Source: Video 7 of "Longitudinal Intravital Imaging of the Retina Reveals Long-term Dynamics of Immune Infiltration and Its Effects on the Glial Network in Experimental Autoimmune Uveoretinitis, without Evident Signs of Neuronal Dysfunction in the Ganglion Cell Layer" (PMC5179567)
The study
The authors built a two-photon setup to film the retina of living, isoflurane-anaesthetised mice repeatedly over weeks. They use it to follow immune cells, microglia and neuronal calcium in experimental autoimmune uveoretinitis (EAU), induced by immunisation with IRBP peptide 1-20.

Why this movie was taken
It belongs to a series (Videos S6-S9) on CX3CR1+/- EGFP mice at different days after immunisation; this one is day 14, called disease onset. The day is from the caption, not printed in the frames. Green: EGFP in CX3CR1 cells (microglia and macrophages). Red: blood vessels, labelled with an injected rhodamine dye. Single panel; projected volume of about 1,400 x 1,400 x 300 µm, one volume per minute, clock 0 to 19 min. Scale bar 300 µm. Small coloured dots and lines are overlaid, probably tracks of individual cells; the caption does not explain them, and their colours are not markers.

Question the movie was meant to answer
What do the CX3CR1 cells look like, do they move, where and in which direction, and does the vessel label change over time?

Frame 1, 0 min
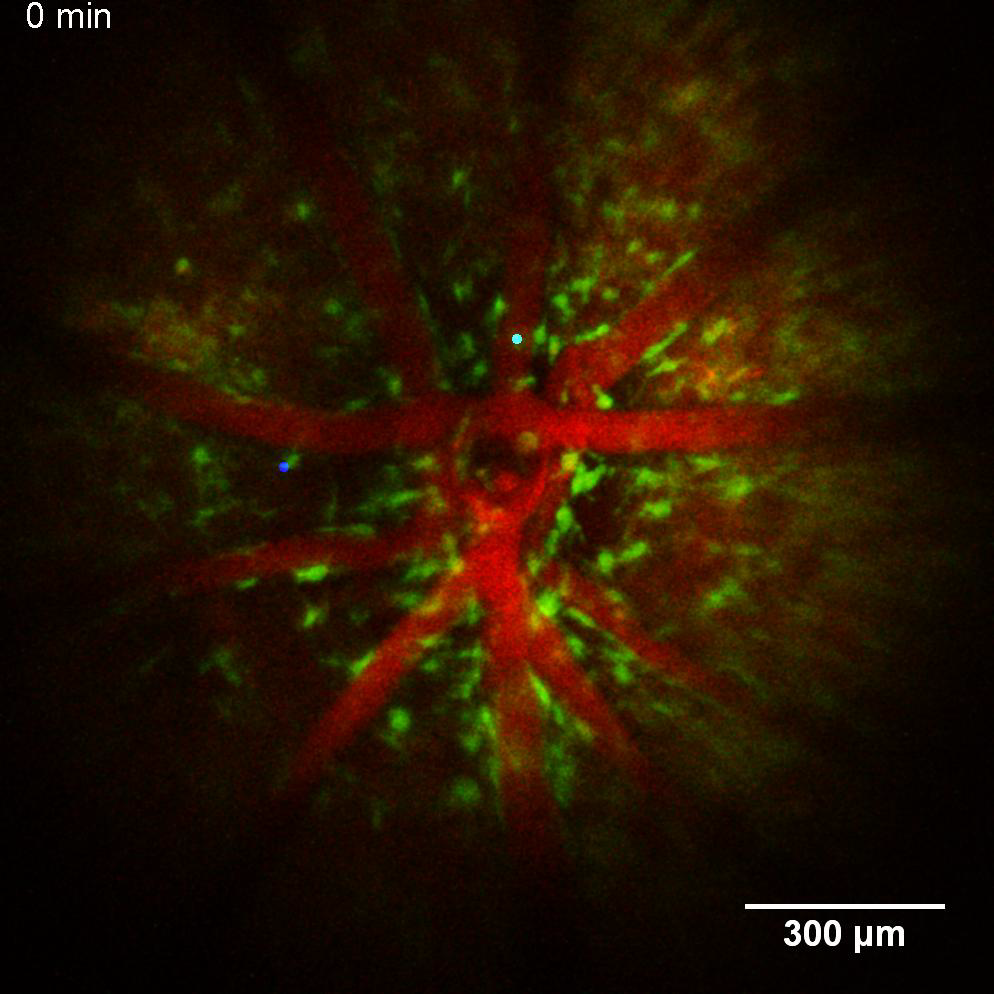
The retina is seen around the optic nerve head, where the central artery and vein divide into the large vessels radiating across its inner surface. Tight junctions between their endothelial cells normally form the inner blood-retinal barrier, holding back plasma and most leukocytes, while resident microglia keep evenly spaced, ramified territories and sample neurons and synapses with moving processes. In EAU, T cells primed against IRBP, a photoreceptor-matrix protein, enter the retina and recruit myeloid cells; this recording asks whether CX3CR1 cells are travelling at disease onset and whether the barrier is holding.

The CX3CR1 cells are already unevenly distributed, crowding around the disc and beside the major vessels. Many are compact, rounded or elongated, several lying parallel to a vessel wall, which suggests activated microglia, perivascular macrophages or newly arrived monocytes; EGFP cannot separate these. Few fine processes are visible, but the eye's optics could hide them, and off-axis blur could exaggerate radial elongation. Rhodamine fills the large vessels, so they are perfused. The weaker rhodamine haze between them could be leaked dye, unresolved capillaries or background, and only a change over time would favour leakage. One frame cannot show migration.

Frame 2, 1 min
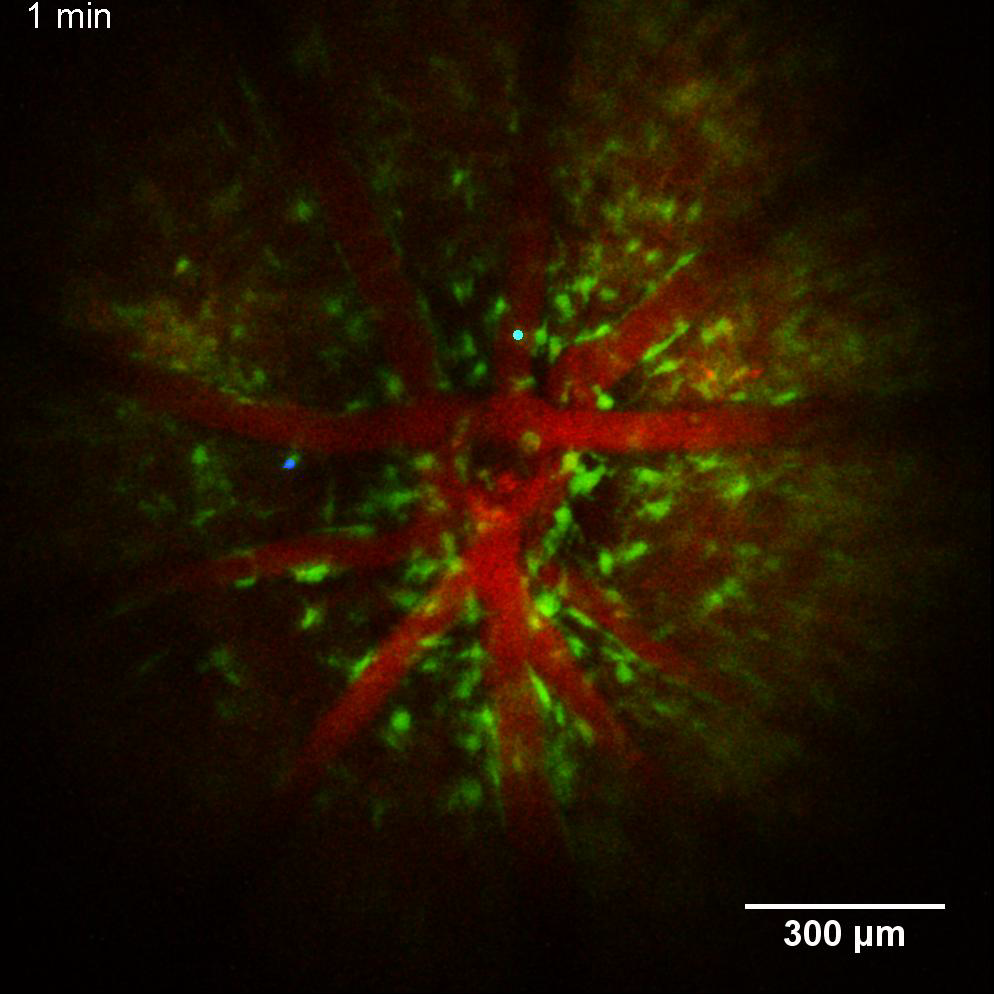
Most CX3CR1 cells hold their positions over this minute. The rounded cells beside the disc and the elongated cells along the vessel walls keep their places and outlines, so there is no collective movement toward or away from the disc. This fits resident microglia, perivascular macrophages or cells that have already settled, though a minute is too short to exclude slow crawling. Whole-cell migration need not involve every cell at once.

Two overlaid markers, probably cell tracks, shift by roughly 6 to 10 µm, one slightly outward along a vessel and the other obliquely toward the disc. The second sits on the edge of a visible EGFP-positive cell body that moves only 1 to 2 µm, so its larger step is probably the marker settling onto the cell rather than migration. The first hides whatever lies beneath it, and a single step could be tracking error.

Rhodamine in the vessels already dims by about 15%, and the haze between them by about 11%, while the CX3CR1 cells stay as bright as before. Loss of dye from plasma would do this; new leakage should raise the haze instead.

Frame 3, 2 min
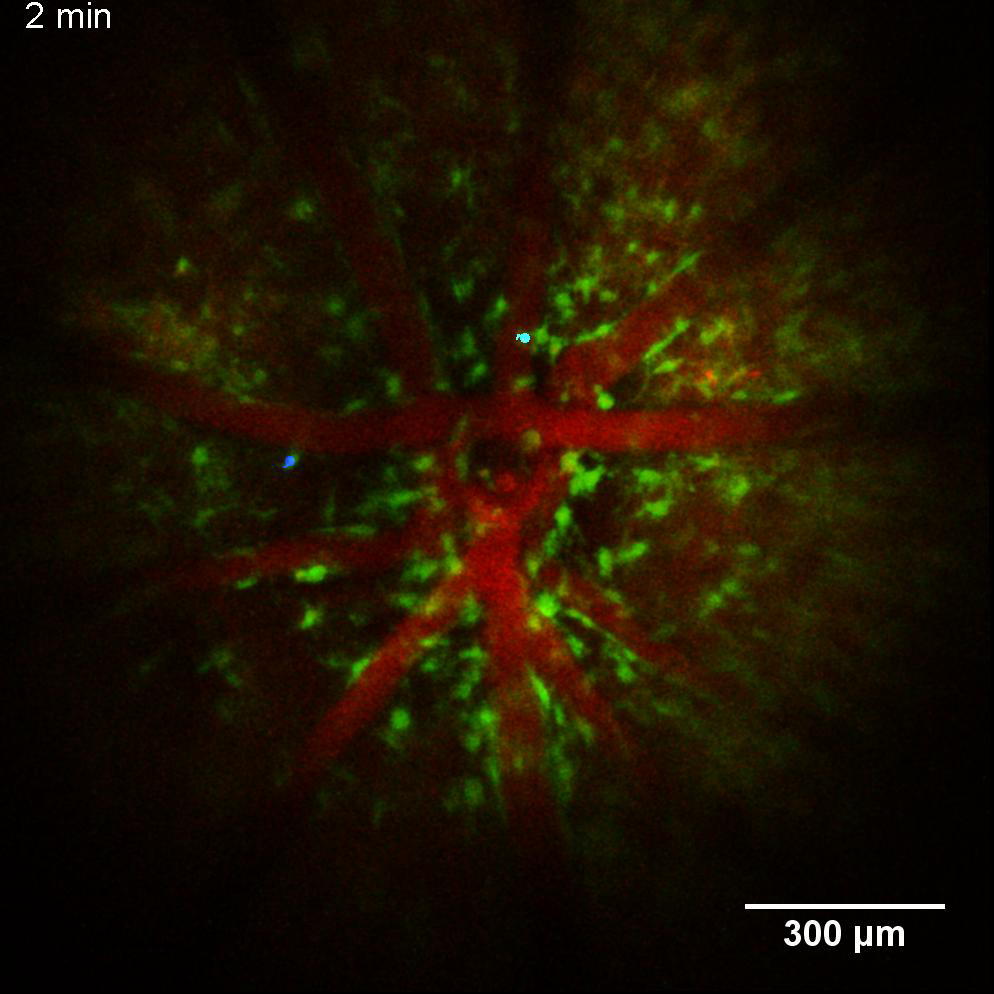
Nearly all the CX3CR1 cells remain in place for a second minute: the rounded cells at the disc margin and the elongated ones along the vessel walls keep their positions and outlines. That supports a largely settled population. Only the longest, thickest processes can be made out, so the fine surveying movements of microglia would go unseen.

The exception may be one tracked object overlying the middle of a vessel that leaves the disc between two groups of CX3CR1 cells. Its marker shifts about 11 µm, mainly across the vessel and slightly toward the disc, while adjacent cells stay still, so whole-eye movement is an unlikely cause of this step. In other tissues, patrolling monocytes crawl along microvessel endothelium at about 12 µm/min [PMC5742122], but the marker hides its target, and the projection cannot separate lumen from wall or tissue. The other marker shifts about 5 µm over an EGFP-positive cell body that hardly moves.

Rhodamine falls a further 14% or so in the vessels and also falls outside them, while EGFP changes little. The dye is therefore fading from the blood, with no sign of it collecting in the tissue.

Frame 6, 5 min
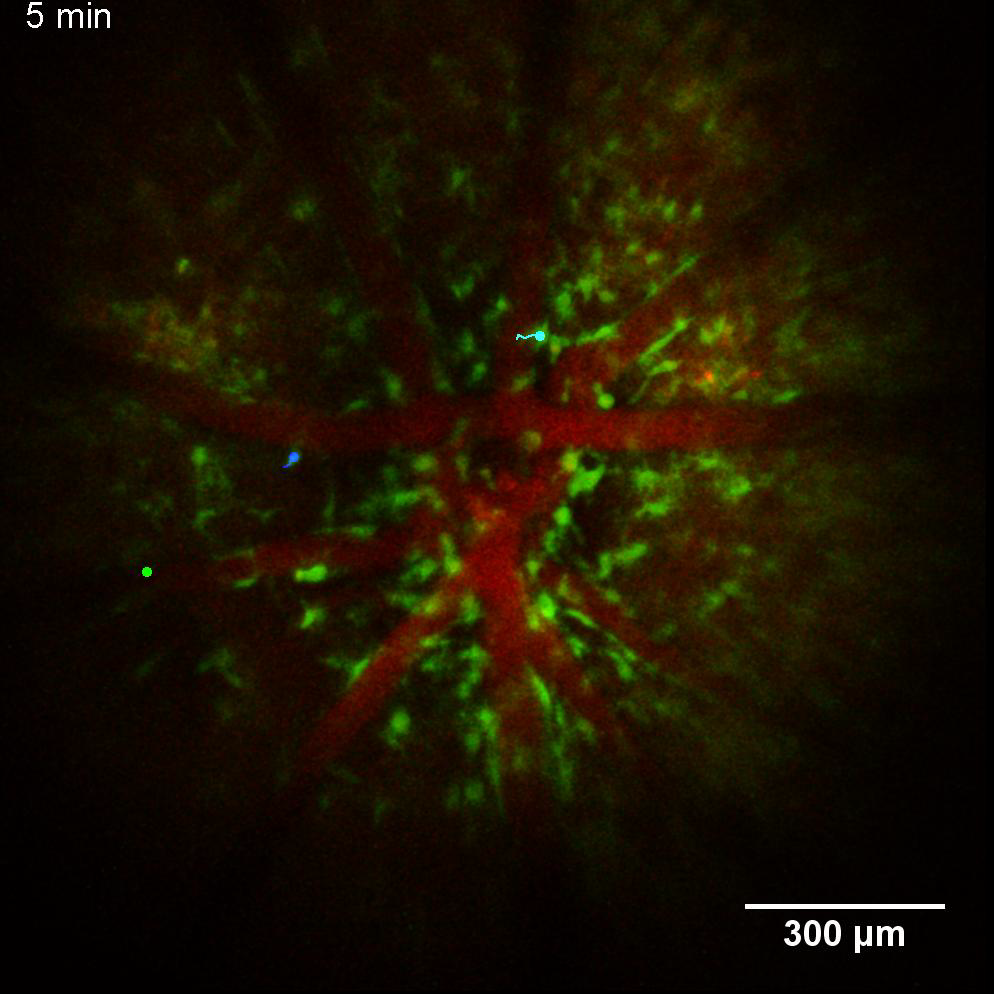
One tracked object is probably a cell crawling through an otherwise settled CX3CR1 population. It started over the middle of the vessel leaving the disc and advances in every one of these three minutes, covering about 23 µm, or roughly 8 µm/min. It runs almost straight to that vessel's edge, where it reaches a compact EGFP-positive cell that has been there since the start. That neighbour and the others hold their places, so eye movement cannot explain the advance. Because the path cuts across the vessel rather than following it, passive carriage by blood is unlikely. Crawling on the wall or in tissue above or below would fit, but the projection cannot show whether it crossed the endothelium, and the marker hides whether it carries EGFP.

The second marker creeps about 8 µm obliquely toward the nearby large vessel, with the EGFP-positive cell beneath it moving about half as far. A third track begins beside an outer vessel branch; its start alone does not show that a cell arrived.

Rhodamine in the vessels drops by another 17% or so, to about 60% of its starting level, and the haze falls slightly. The CX3CR1 cells stay equally bright and sharp, so a focus change is unlikely; clearance of dye from plasma fits better, and fresh leakage remains unsupported.

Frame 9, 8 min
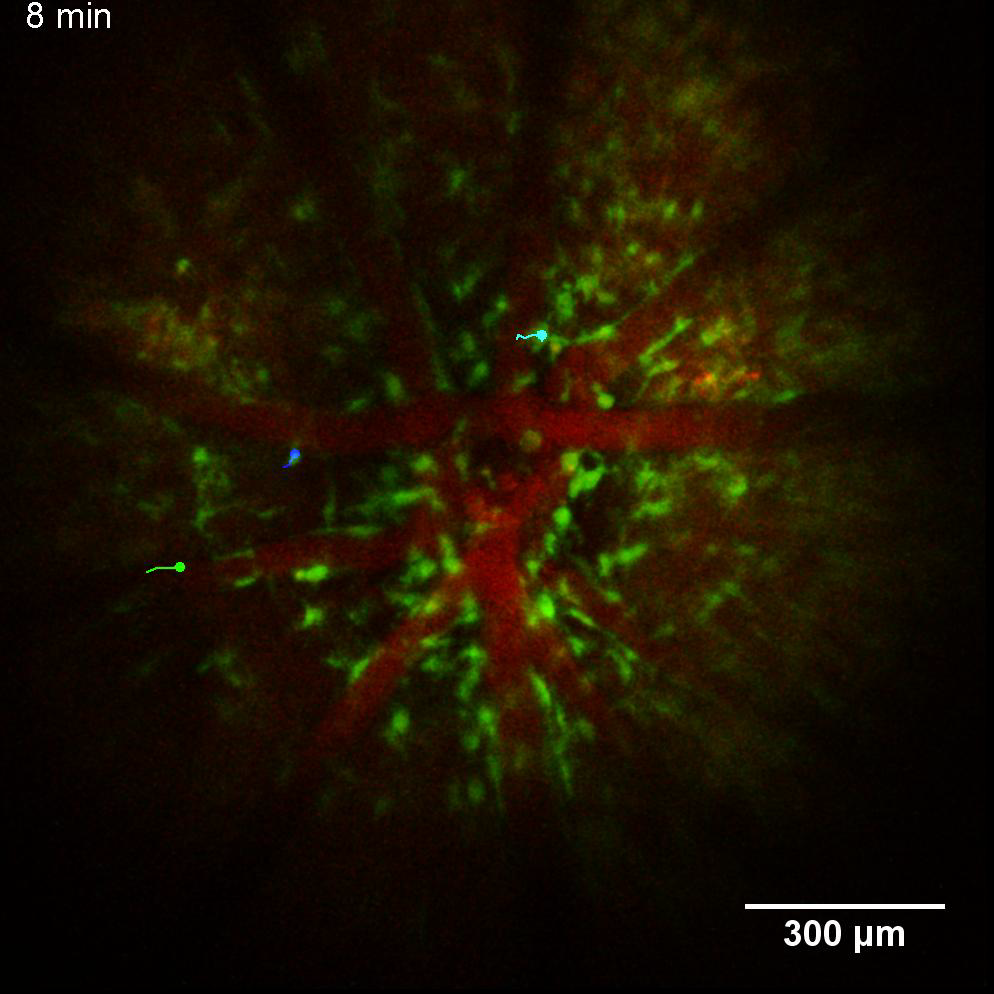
Two tracked objects now behave differently: one travels while the other stops. Along the outer vessel branch, the newest track advances toward the disc in each of the three minutes, covering about 50 µm at a fairly steady 17 µm/min while nearby CX3CR1 cells stay put. If it follows one cell, the path suggests crawling guided by the vessel, on its inner or outer surface. Blood would carry a free cell far faster, and resident microglial somata rarely travel this quickly: in cultured young retina they average about 0.9 µm/min [PMC8608893]. The marker hides its target, so cell type and EGFP label remain unconfirmed.

The object that moved from mid-vessel to the vessel's edge has stalled at the compact CX3CR1 cell there, jittering with only about 3 µm net gain. It may have adhered or be probing its neighbours. The third tracked object, an EGFP-positive cell below the large vessel, is essentially stationary.

Most CX3CR1 cells keep their places, so movement remains individual rather than collective. Vessel rhodamine falls only about 7% more and the haze has not grown, giving no evidence of new leakage.

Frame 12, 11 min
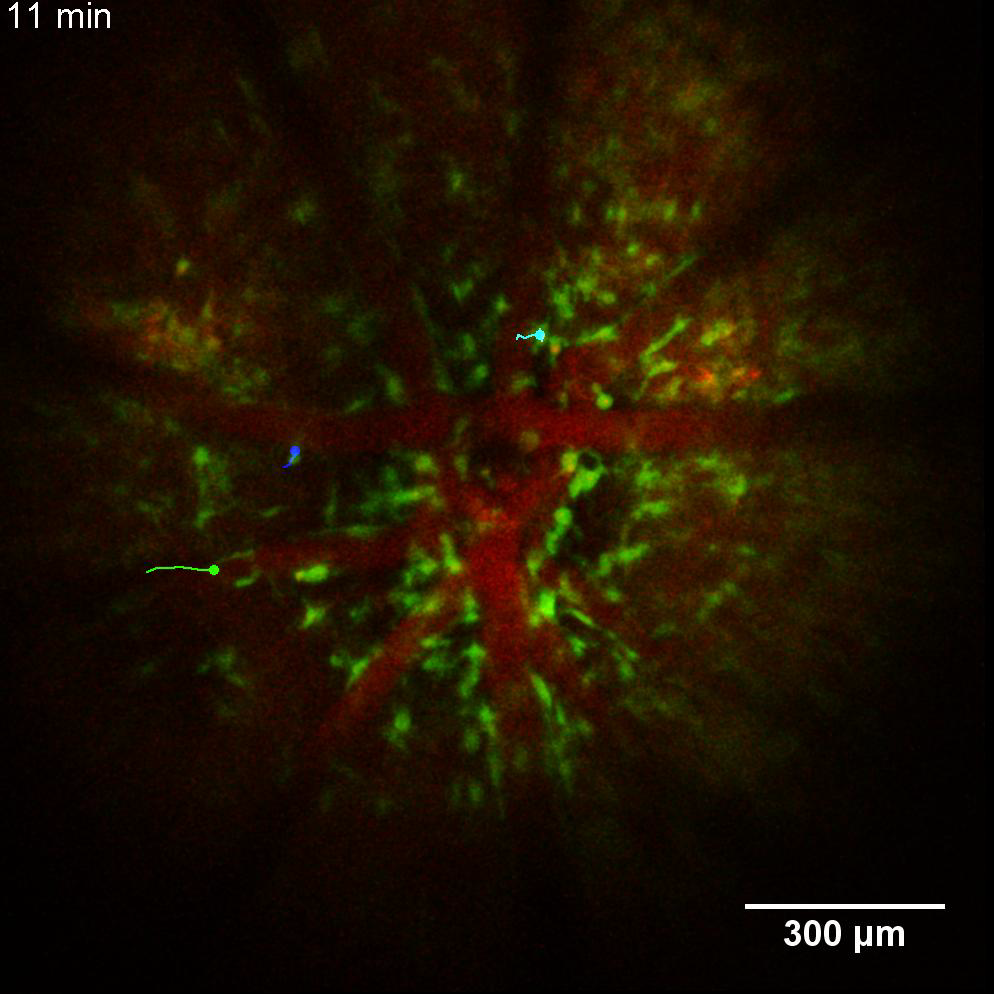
The cell tracked along the outer vessel branch keeps travelling toward the disc, so its migration is sustained rather than a brief burst. It covers another 51 µm or so, with steps lengthening from about 12 to 21 µm per minute, and has gone roughly 100 µm in six minutes on a nearly straight path. Neighbouring CX3CR1 cells stay put. Such persistence suggests guidance by the vessel wall: in other tissues, patrolling monocytes crawl on microvessel endothelium at about 12 µm/min [PMC5742122], but a T cell or a perivascular route would also fit. It now nears two elongated CX3CR1 cells flanking the branch; contact cannot be judged in projection.

The object at the edge of the vessel leaving the disc remains arrested by the cluster, shifting about 9 µm at 10 min and then returning. This resembles local probing, though tracking error could mimic it. The third object makes no sustained advance.

Rhodamine haze rises by about 12% while vessel rhodamine stops falling. The rise comes at once on all sides of the disc, so a change in excitation or detection is likelier than leakage. One rhodamine spot inside the CX3CR1 cluster brightens more than this, by about a third, while its EGFP is steady, which could be dye collecting in a cell.

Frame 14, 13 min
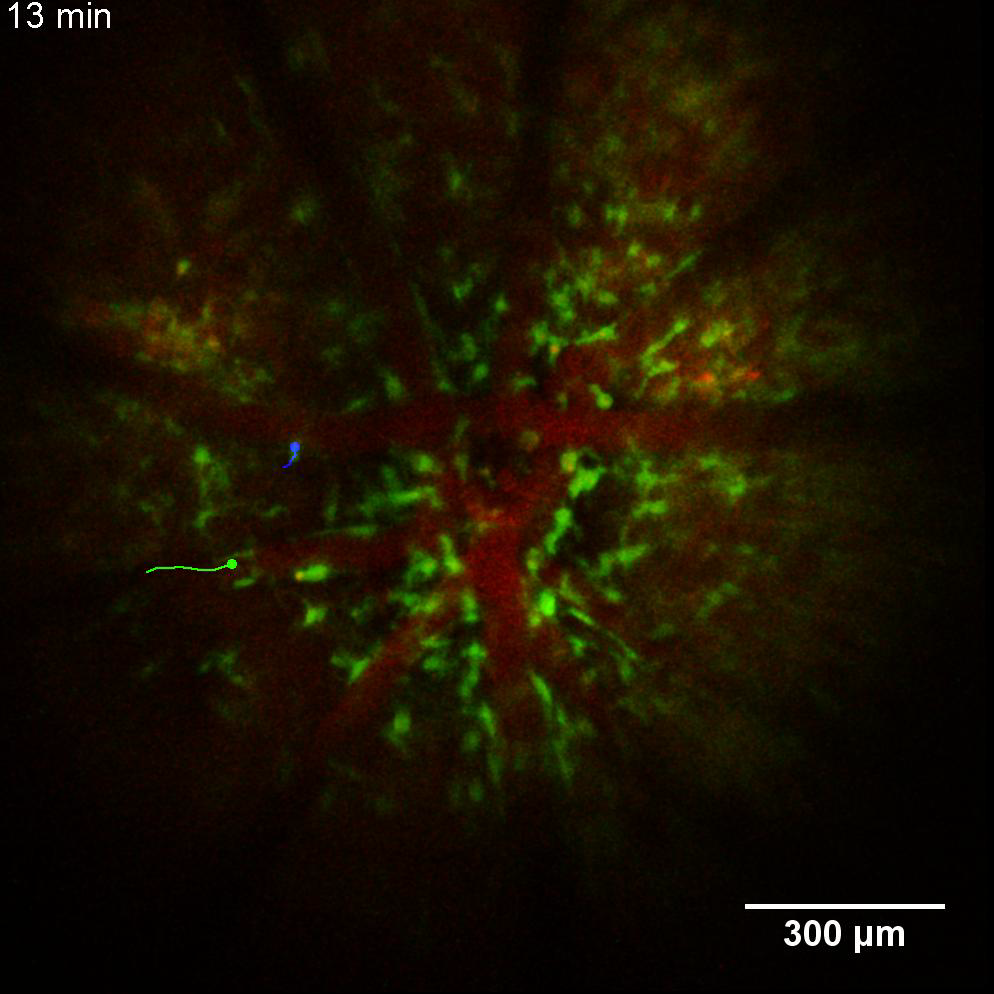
The cell travelling along the outer vessel branch is slowing as it reaches the two elongated CX3CR1 cells flanking that branch. It still heads toward the disc, but its steps shorten from about 21 µm to 19 and then 10 µm per minute, bringing the total path to roughly 130 µm in eight minutes. Adhesion or contact with those cells could slow it, but so could ordinary variation in crawling speed, and two steps cannot decide between them.

The track that ran from mid-vessel to the vessel's edge ends after 11 min. With the marker gone, a compact EGFP-positive cell is seen there, but it already occupied this site at 0 min, so it is an established member of the cluster. The traveller either lies against it unresolved or was lost from tracking; the track's end does not mean a cell left or died. The third tracked object edges about 6 µm toward the large vessel.

Other CX3CR1 cells hold their places. Vessel rhodamine drops by about 20% and the haze by about 14%, undoing its recent rise, while EGFP falls only about 3%. A focus change would have dimmed the cells too, so falling plasma dye, plus some fluctuation in rhodamine detection, is likelier; nothing indicates leakage.

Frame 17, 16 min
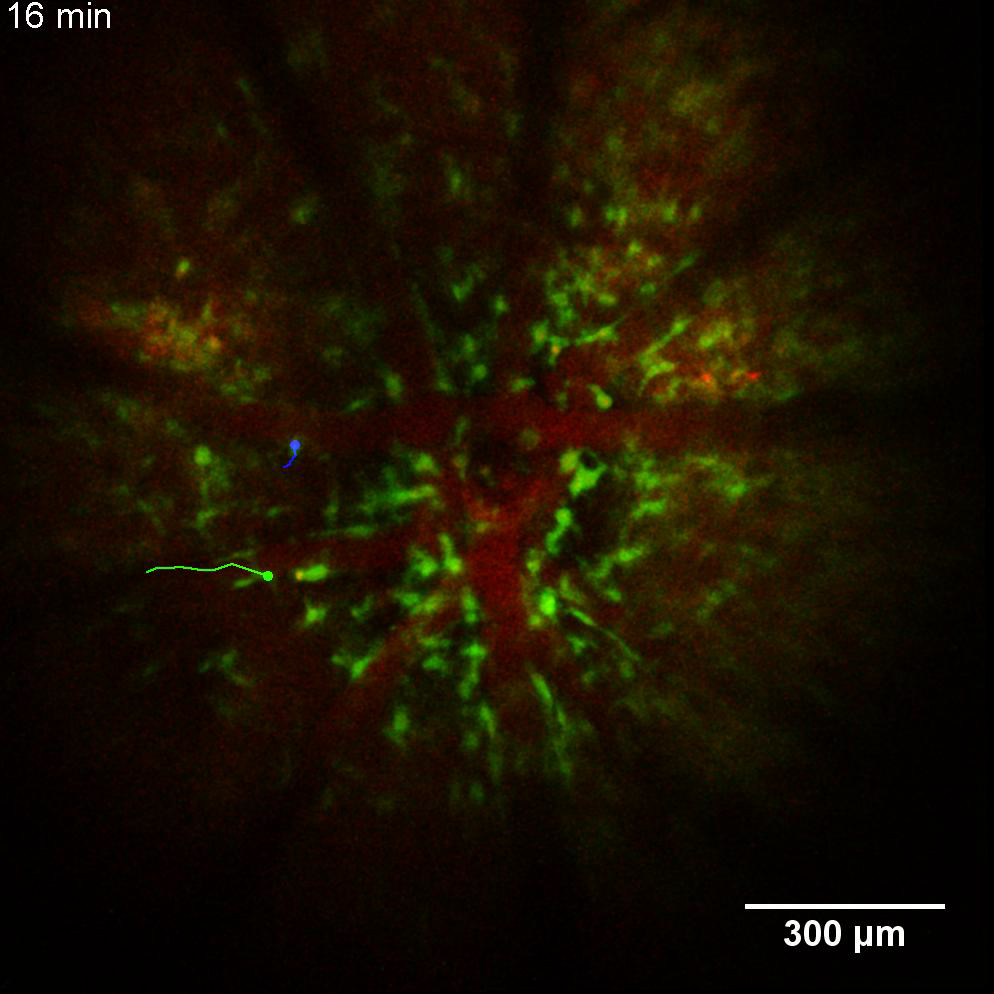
The cell travelling along the outer vessel branch passes between the two elongated CX3CR1 cells and keeps going, so they did not arrest it. The slowing as it reached them was transient: its next steps are about 28, 9 and 20 µm, for a total path near 185 µm in 11 minutes. This stop-and-go pace is typical of amoeboid leukocytes, which move in bursts as adhesions form and release. The cell also turns slightly, crossing the branch obliquely while still heading toward the disc, so it is probably crawling on or beside the wall rather than being carried in a stream.

Nearly 50 µm ahead lies a rhodamine spot at the outer end of a bright, stationary EGFP-positive cell. The spot has been there since the first minutes and has brightened by roughly two thirds, while the cell's EGFP is steady and the vessels fade. Dye taken up by the cell fits this better than a capillary, which should fade with the other vessels.

The remaining marker near the large vessel shifts only about 3 µm, but the EGFP-positive body once visible at its start is fading from that place, so the cell itself is probably moving with the marker. Other CX3CR1 cells stay put. Haze outside the vessels shows no sustained growth, so fresh leakage remains unsupported.

